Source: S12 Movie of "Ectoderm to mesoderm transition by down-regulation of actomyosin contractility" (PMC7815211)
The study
The authors compare ectoderm and mesoderm from early Xenopus gastrulae, as single cells and as tissue explants, and test how the Rho/Rock pathway, which controls actomyosin contractility, affects their behaviour.

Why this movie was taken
It belongs to a set of explant movies comparing untreated and manipulated tissues. Here a piece of mesoderm was cut out, left to round up for about 45 min, incubated for another 45 min with the Rock inhibitor Y27632 (50 µM where the paper gives the dose), then placed on fibronectin-coated glass. Single panel: bright field (grey) merged with blue fluorescence; the caption of a companion movie says blue is Hoechst-labelled nuclei. One frame every 2.5 min, 10x objective; the printed clock (h:min:s) runs from 00:00:00 to 02:52:30. The scale bar is unlabelled, probably 100 µm as in the matching figure.

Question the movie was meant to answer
With Rock inhibited, how do the outline and area of a mesoderm explant on fibronectin, and the arrangement of its cells and nuclei, change over time, if at all?

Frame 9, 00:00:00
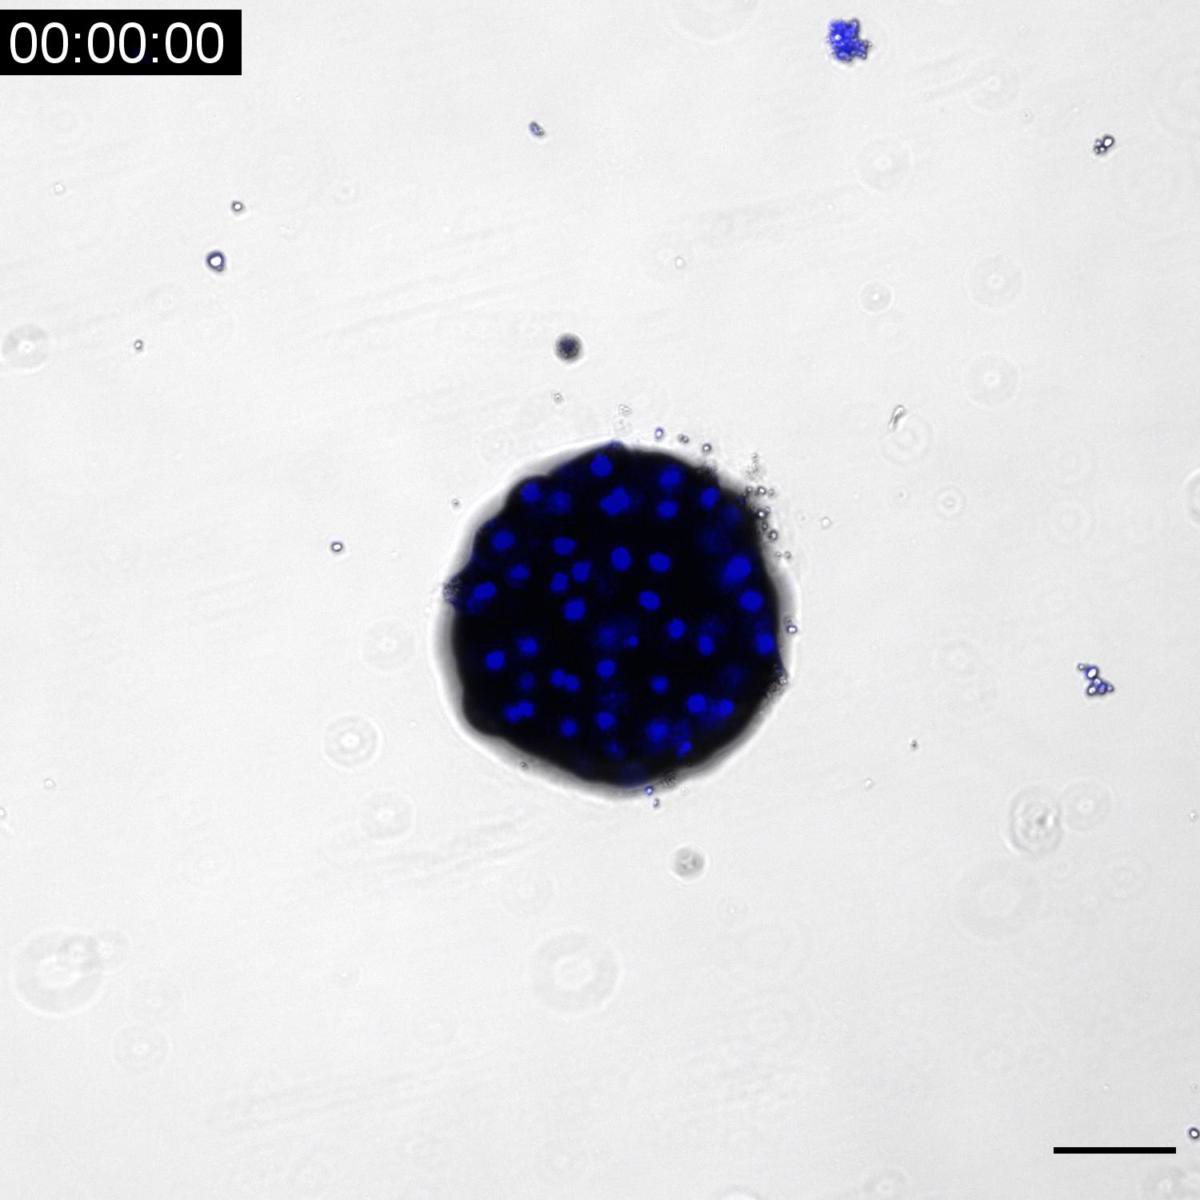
This is a ball of gastrula mesoderm: large, yolk-rich cells held together by cadherins, whose actomyosin cortices pull on the tissue surface. Yolk and thickness make it opaque in bright field, so Hoechst-labelled nuclei are the main guide to where individual cells lie. In the embryo, mesoderm moves inward and crawls over fibronectin lining the blastocoel roof, gripping it through integrins and extending actin-based protrusions. An explant on fibronectin therefore faces a contest: cohesion and cortical tension keep it compact, while adhesion and protrusion draw cells onto the substrate. Rock normally sustains contractility by promoting myosin light chain phosphorylation. Y27632 blocks that step, so the movie asks how the balance shifts when tension is lowered.

At time zero the tissue is still compact, nearly circular and roughly 280 µm across if the bar is 100 µm. It had already rounded before the drug was added, so this shape is probably inherited from that step, and 45 min of inhibition has not made it fall apart. Some forty or more nuclei are scattered throughout the outline, the blurred ones probably lying deeper. The edge is gently scalloped by bulging cells, but no sheet of cells or clear protrusions extends onto the fibronectin, so spreading has not visibly begun.

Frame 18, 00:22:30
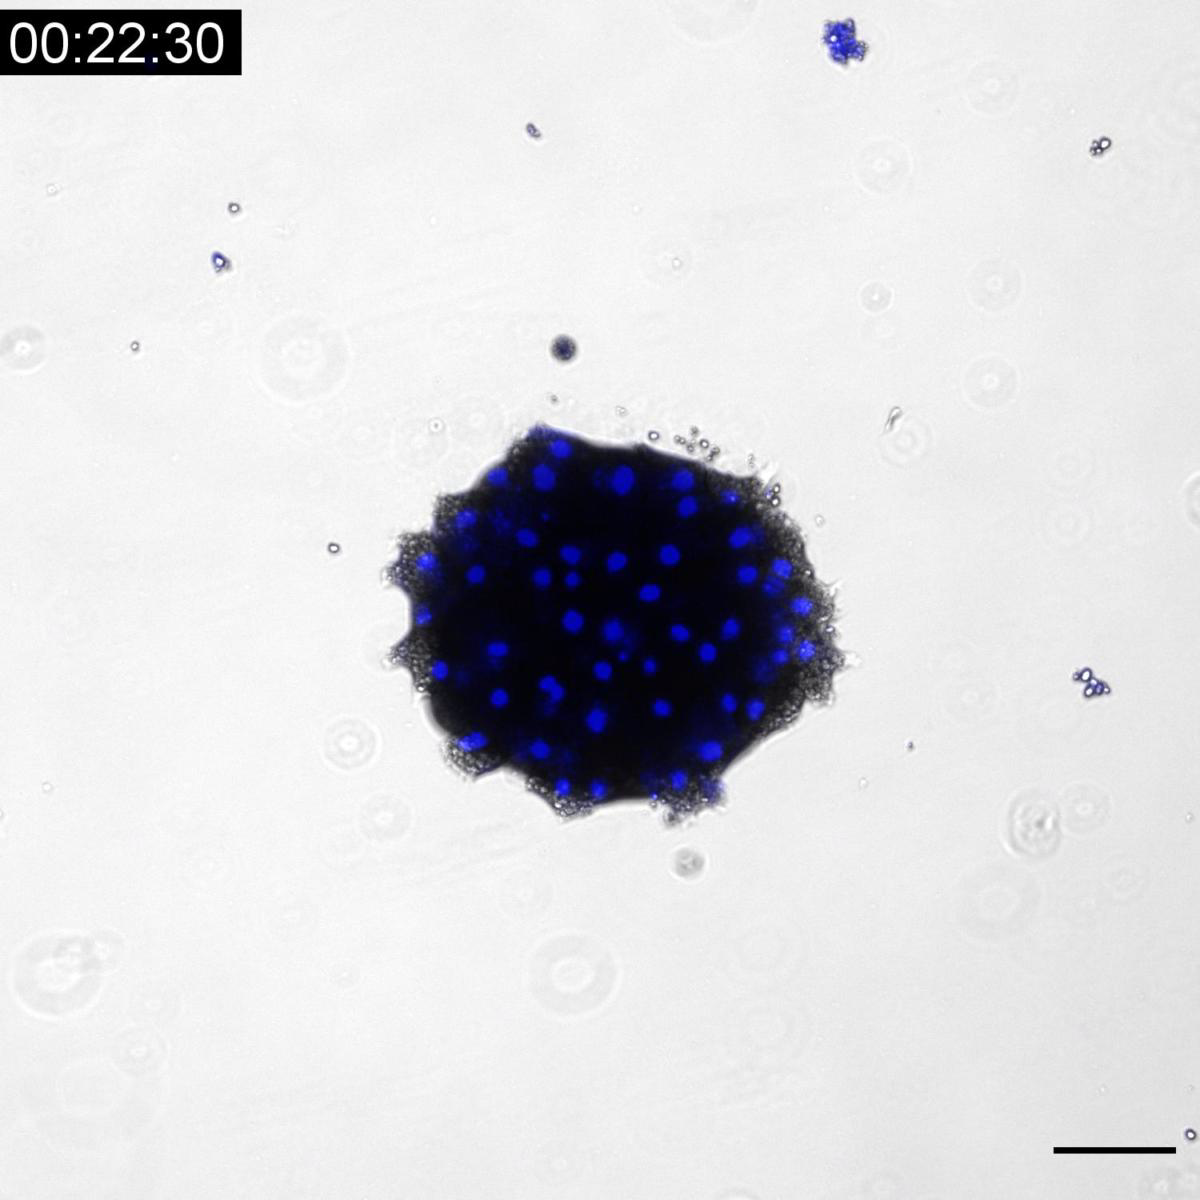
The mesoderm has attached and begun spreading: adhesion and protrusion are now winning over the forces that kept it round. Marginal cells flatten onto the fibronectin, thinning enough for their yolk granules to show as a translucent, grainy rim with short spiky protrusions. This starts by 5 min as small patches on opposite flanks, then involves most of the margin by 15–20 min. The tissue now spans roughly 370 by 320 µm, with about 40% more area.

Spreading is uneven. Clusters of cells advance as lobes, while smooth, straight or concave edges stretch between them. Such edges suggest that cohesion and some residual tension still link the anchored points, despite Rock inhibition. Several nuclei now lie within the thin rim, so whole cells, not just protrusions, are moving outward, while many central nuclei keep roughly their relative positions. No cell has clearly detached. Untreated mesoderm also spreads on fibronectin, so this alone does not reveal the drug's effect.

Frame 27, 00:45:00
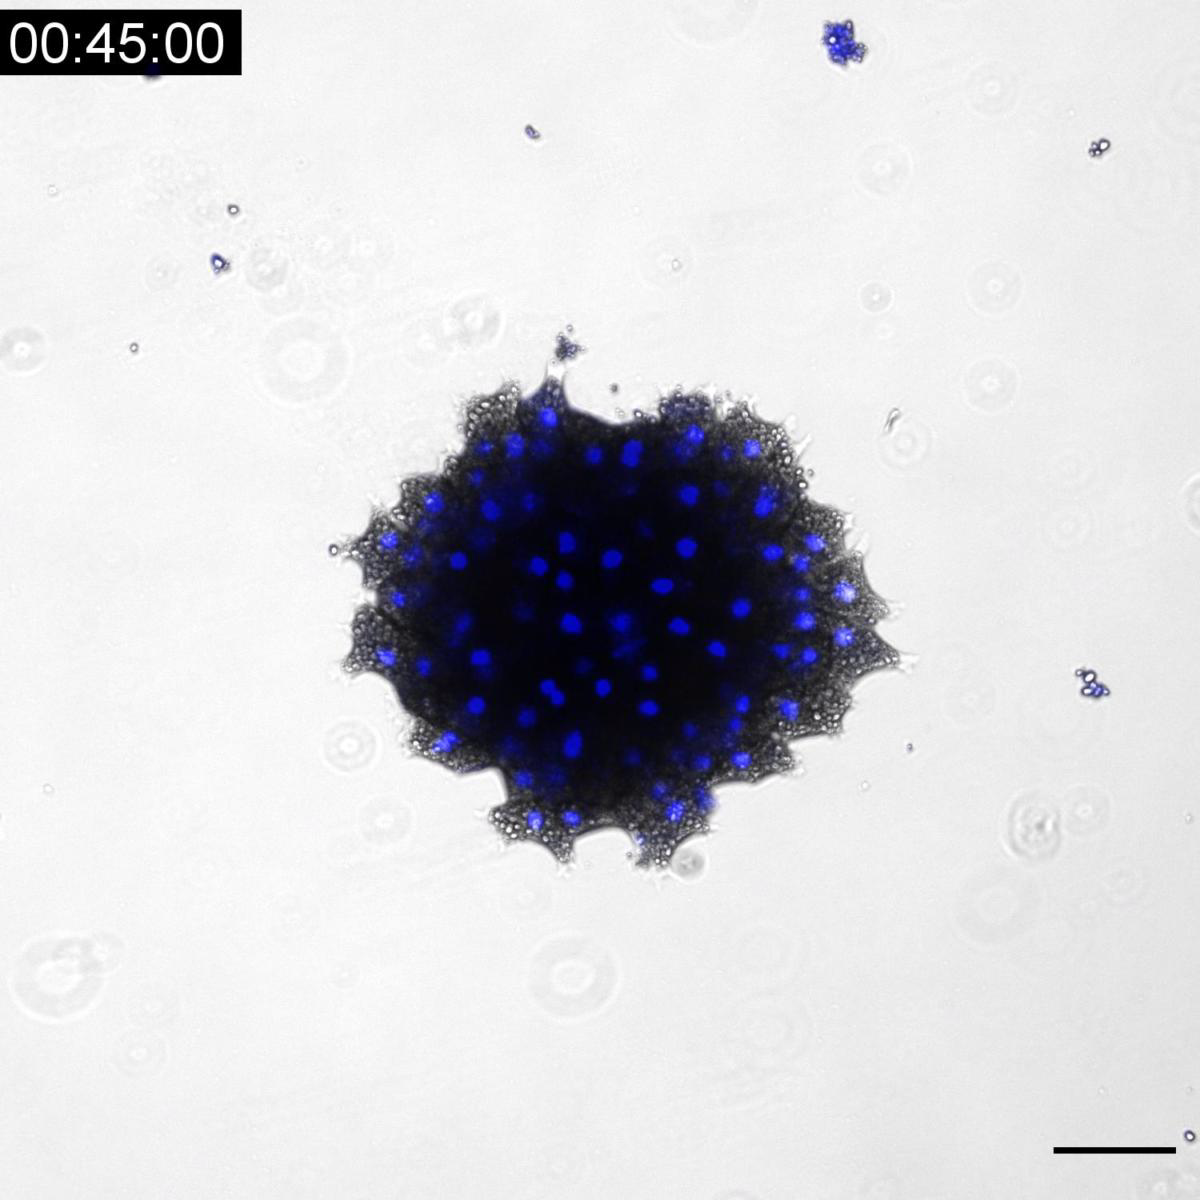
The mesoderm is spreading faster, and almost its whole margin now takes part. The flank that was smooth at 22 min breaks into advancing lobes by about 30–35 min. The tissue reaches roughly 465 by 405 µm, about 40% more area again, and its edge now advances at about 1.35 µm/min on average, up from about 1.0 earlier.

Marginal cells pull furthest: their nuclei move outward about 20–40 µm (roughly 1–1.7 µm/min), intermediate nuclei less, and central ones hardly at all. This gradient suggests that cells crawling at the edge stretch a cohesive tissue rather than each cell dispersing on its own, much as leading Xenopus mesendoderm cells pull attached followers forward [PMC11360141]. The opaque core remains thick, probably multilayered, and may supply cells to the thin rim.

The lobes are now pointed, with fine spikes, and dark clefts separate some neighbours. Concave arcs still span the gaps between them, so adhesion between cells holds and some tension may persist. Protrusion, presumably actin-driven, continues under Rock inhibition. No marginal cell has clearly broken away.

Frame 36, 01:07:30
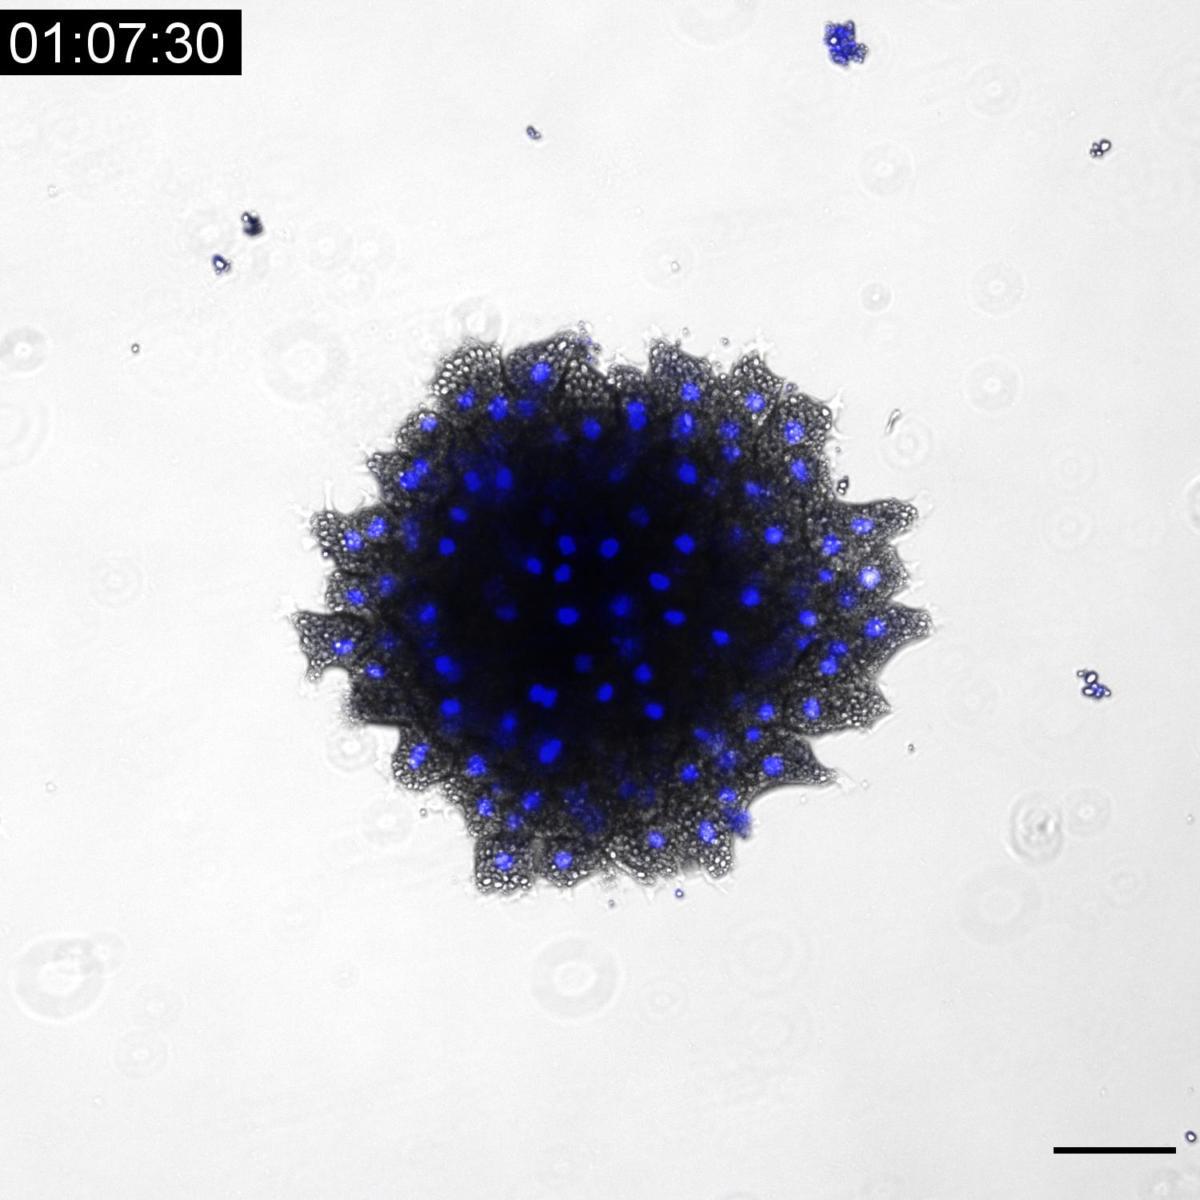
The mesoderm keeps spreading, now about 525 by 475 µm, about 35% more area. The edge advances at a nearly constant 1.4 µm/min on average, so a larger circumference gains more tissue area than in the last interval, by about a quarter.

Cells have advanced into stretches that lagged. Two smooth concave arcs between anchored lobes roughen and fill with flat, granular cells, one by about 55 min and the other by about an hour, so any tension along those edges did not hold the cells back. A clear concave arc still remains on another flank.

Thinning is also moving inward: the translucent rim widens while the darkest part of the core shrinks, and more nuclei become visible in thin tissue. Deeper cells are probably flattening or intercalating toward the glass, though thinning could simply reveal nuclei already there. Marginal nuclei move outward about 25–40 µm, intermediate ones about 10–25, and the centre stays nearly still, so the tissue still stretches as a unit. Dark boundaries and notches separate marginal cells, yet none has clearly detached: with Rock inhibited, cohesion still limits dispersal.

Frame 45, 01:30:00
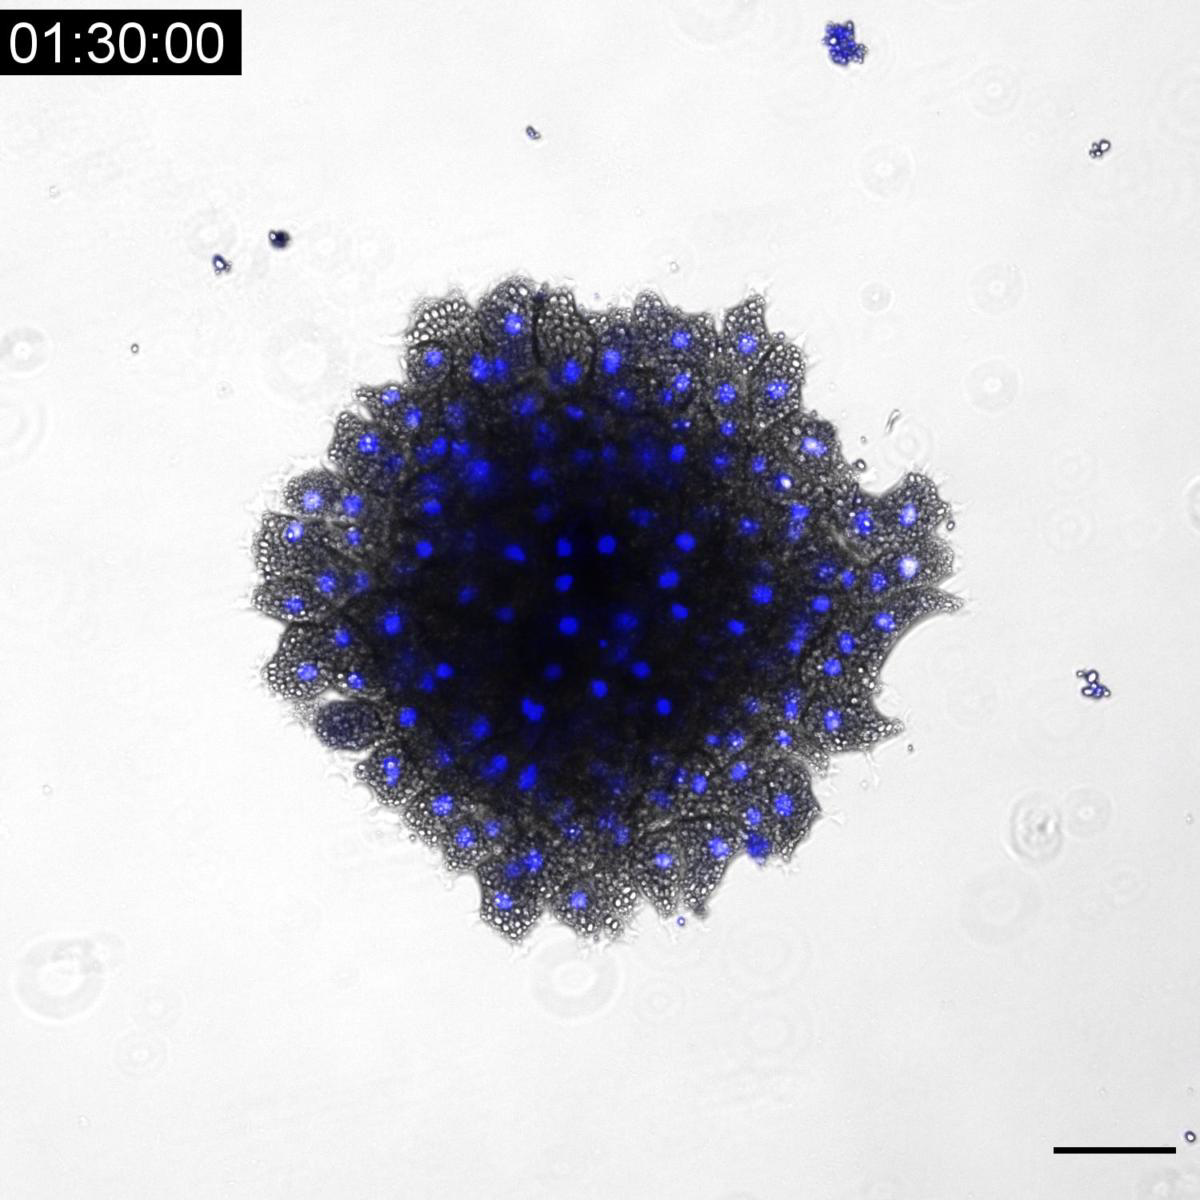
The mesoderm spreads on without slowing, reaching roughly 585 by 550 µm, again about 25–30% more area, with the edge still advancing about 1.4 µm/min. Cells fill the lagging arc by about 01:15. A new smooth arc then widens on another flank between advancing lobes, so some tension may still link anchored cells and arise wherever neighbours advance unequally.

Most marginal nuclei move outward about 25–35 µm, the fastest just over 40, intermediate ones about 15–30, and central ones usually under 10, so stretching continues. Thinning is now reaching the core: it lets more light through, and additional nuclei appear across it. As the tissue is still growing in area, its inner layers are probably flattening or interleaving.

From about 01:15 one dense cell stands out at the margin, with diffuse Hoechst and no distinct nucleus. It stays thick between flat neighbours while its outline shifts between rounded and angular, and it is carried outward with them; it may be damaged or dying, or simply too thick and yolk-laden for its nucleus to show. Clefts deepen around some cells, but none has clearly detached.

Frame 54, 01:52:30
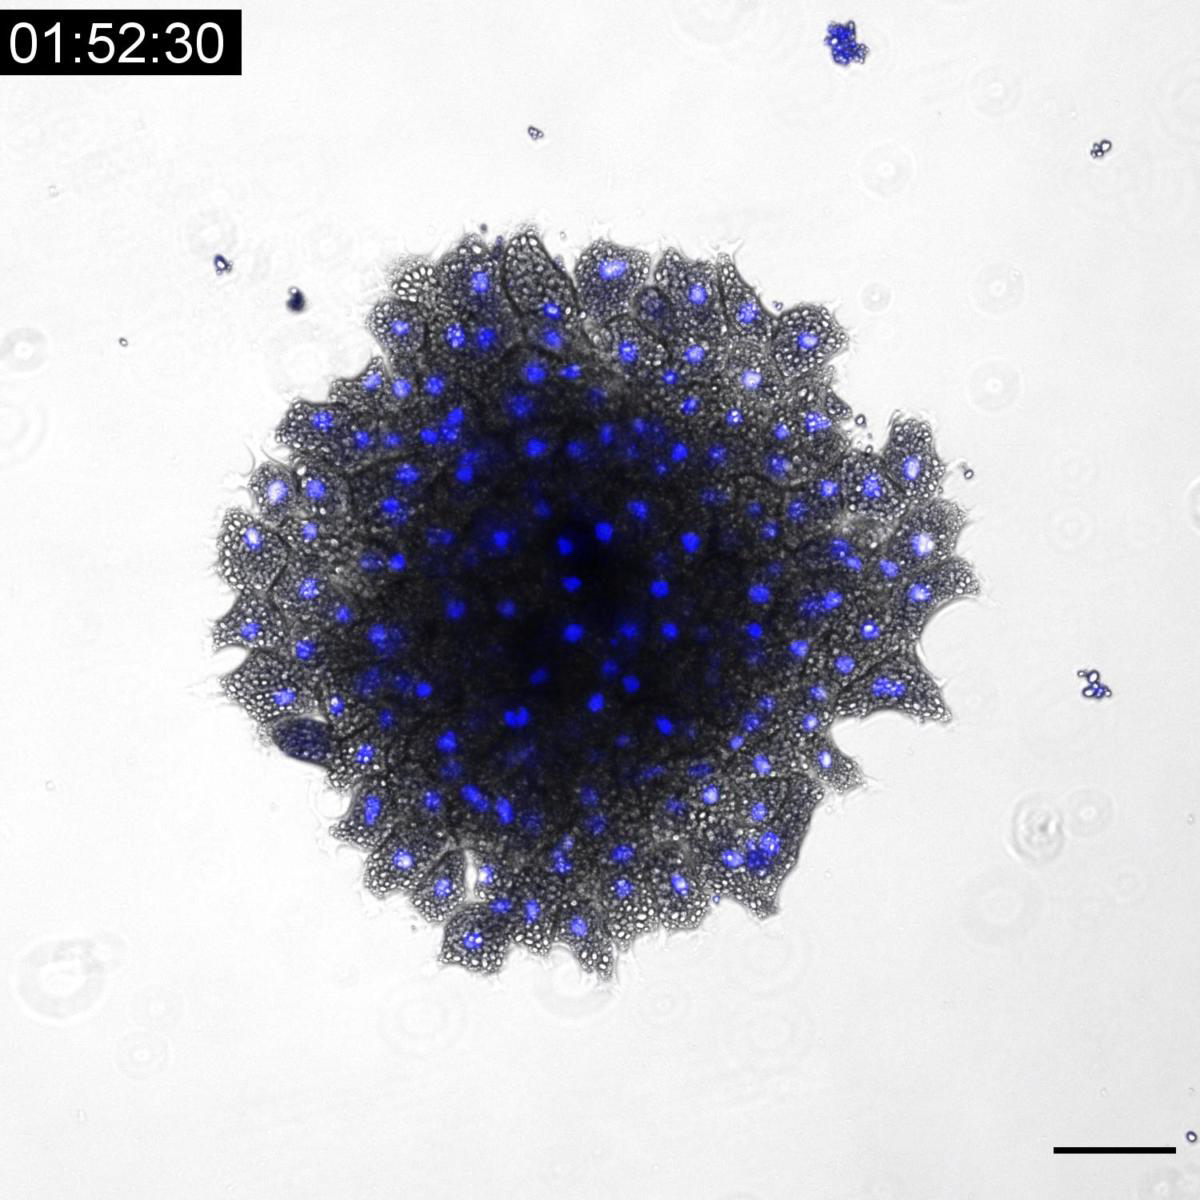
The mesoderm keeps adding area at much the same rate, reaching about 630 by 620 µm, another 20–25%, and becoming more evenly round as lagging flanks catch up. The arc noted at 01:30 persists, still about 100 µm across and 35 µm deep, because the cells behind it advance about 40 µm together with the cells that anchor it; a new concave stretch forms on the far side of one anchoring cell. Some arcs are therefore stable while moving, which fits residual tension or simply a stretched edge between faster cells.

Many marginal nuclei travel roughly 15–30 µm outward, whereas most central ones move less than 10. The opaque core continues to shrink and transmit more light, consistent with further flattening or intercalation.

From about 01:45 a bright slit opens inside the thin rim, apparently exposing bare glass between cells. Cell–cell contacts have probably given way there under outward pull, the clearest local failure of cohesion so far. Neighbours still bridge the gap, and no cell has clearly left. On another flank a dark, yolk-filled wedge begins to jut from a marginal cell. The dense cell remains at the margin, carried another 40 µm outward.

